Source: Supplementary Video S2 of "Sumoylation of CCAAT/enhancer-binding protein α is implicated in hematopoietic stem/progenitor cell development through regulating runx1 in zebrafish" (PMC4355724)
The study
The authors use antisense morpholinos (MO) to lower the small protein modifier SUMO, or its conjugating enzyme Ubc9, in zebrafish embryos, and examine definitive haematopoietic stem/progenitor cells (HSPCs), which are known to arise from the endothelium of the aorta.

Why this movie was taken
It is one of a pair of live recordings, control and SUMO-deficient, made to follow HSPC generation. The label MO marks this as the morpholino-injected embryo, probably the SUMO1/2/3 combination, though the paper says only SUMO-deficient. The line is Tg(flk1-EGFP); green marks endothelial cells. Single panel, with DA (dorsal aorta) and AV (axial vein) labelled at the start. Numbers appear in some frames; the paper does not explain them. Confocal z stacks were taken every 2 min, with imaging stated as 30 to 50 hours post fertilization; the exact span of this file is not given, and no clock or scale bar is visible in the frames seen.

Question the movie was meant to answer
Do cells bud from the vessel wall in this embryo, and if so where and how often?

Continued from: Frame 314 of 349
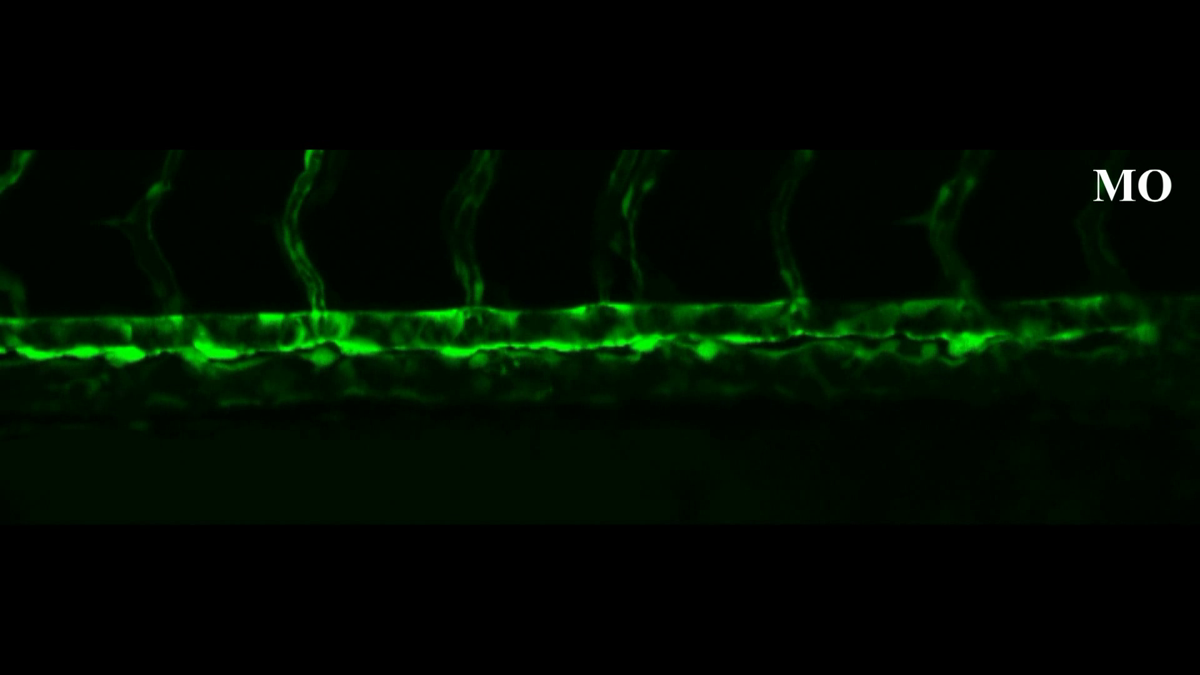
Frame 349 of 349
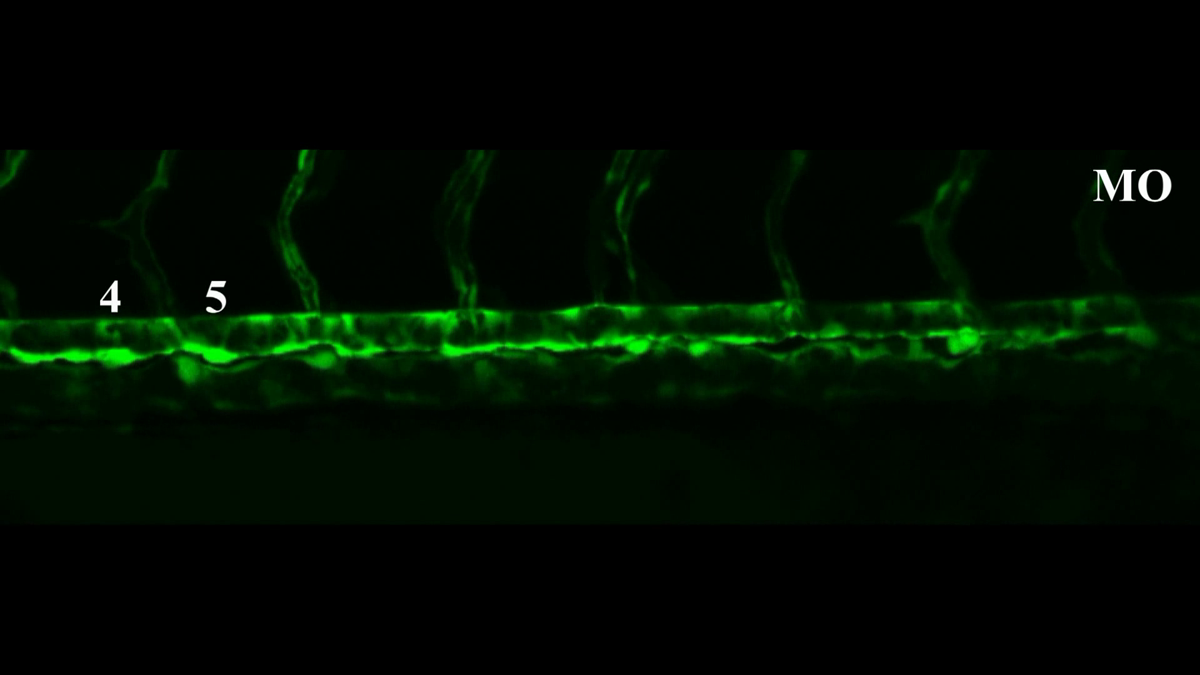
A cell beneath the aortic floor, between the second and third intersegmental vessels, is rounding up and moving toward the vein. It begins as a dim wedge below a thick floor cell, lengthens downward by about frame 326 and hangs as a distinct round lobe by 349, still touching the wall. The wedge separated from a floor bulge around frames 240–250, so an aortic origin is likelier than a vein-roof cell, although the two overlap here. This could be a late stage of HSPC exit. The round body between the fifth and sixth vessels likewise stays beneath the floor without leaving.

The EGFP-bright floor cell above the lobe lowers its raised end and spreads along the wall. The authors' "5" lies over it and "4" near another thick, anchored floor cell, so the numbers probably mark candidates and not completed exits.

The seventh-vessel body compacts again but stays anchored. The particles below the fourth vessel fade, consistent with clearance or drift out of focus.

By the end, the SUMO-deficient aorta is intact. Cells still contract and reach its underside, but none has been followed free of the wall toward the vein, and two rounded cells have vanished from its luminal face. Whether any of them become or survive as HSPCs needs a blood marker.

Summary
In zebrafish embryos, some endothelial cells in the aortic floor normally become haemogenic, contract, bend toward the vein and detach as HSPCs. Here the SUMO-deficient aorta kept a continuous roof and floor for all 349 frames. About a third of these repeat the frame before, so the movie holds about 228 new images, or 7.6 hours if each is one 2-minute stack. By the fifth intersegmental vessel, a rounded cell on the luminal face vanished between frames 57 and 59. A larger floor cell there shortened by about a quarter (68–156, about 2 hours), stayed anchored and later lengthened again. Its smaller neighbour squeezed through the floor at 158–162, and by 226 gave way to a dimmer body without loss of total EGFP; that body sank beneath the floor at 287–298 and stayed attached. By the seventh vessel, a cell rounded on the luminal side (164–242) and vanished by 244. A lobe that separated from the floor near the second vessel (240–250) hung beneath it at 349. Below the fourth vessel a pale cell broke into EGFP-positive spheres at 125–130, and the bright body beside it then moved off toward the vein.

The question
Partly. Cells do start to bud: one crossed the floor by the fifth vessel, and two rounded bodies, between the second and third and between the fifth and sixth vessels, ended beneath it. None was followed free of the wall toward the vein. Two more rounded cells were lost from the luminal face (57–59, 242–244), by release into the blood, bursting or movement out of depth. There is therefore no reliable release rate. The authors' numbers reach five here and ten in their control over a similar length of aorta and about 282 new images (9.4 hours), or about 0.7 against 1.1 per hour. Several numbers in both movies mark cells that stay, so they count candidates. In the control, one numbered floor cell bends downward and separates from its neighbours within frames 275–333, a completed step not seen here. Fewer candidates fits reduced budding, but this is one embryo of each kind, and EGFP doesn't report blood fate.

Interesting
1. Neighbouring floor cells behaved differently: one contracted for hours and relaxed again, while the smaller one passed through the floor in under ten minutes. Normal zebrafish have two emergence types, one resembling migration through the endothelium, and their balance depends on Runx1 (PMC11136496). Low SUMO might shift that balance. The contrast is clear; the SUMO effect is speculative. Image a luminal-membrane reporter with runx1 in both embryos. Flat-to-cup bending alone averages 6.5 hours in normal embryos (PMC6105311), so longer recordings are needed.

2. Two cells rounded on the luminal side and vanished within a few minutes. In embryos without blood flow, some cells emerge into the lumen and some released cells burst (PMC6105311). Confidence is high for the losses and low for the cause. Test with faster imaging, flow measurement, annexin V and p53 knockdown to check morpholino toxicity.

3. A cell below the fourth vessel fragmented, the pieces gathered against a bright neighbour, and that mass moved toward the vein (125–226). Macrophages remove some newborn stem cells in zebrafish (PMC9524573), so the mass could be a phagocyte with its meal. Confidence is moderate for debris and low for its source. Test with a macrophage reporter and photoconverted floor cells.

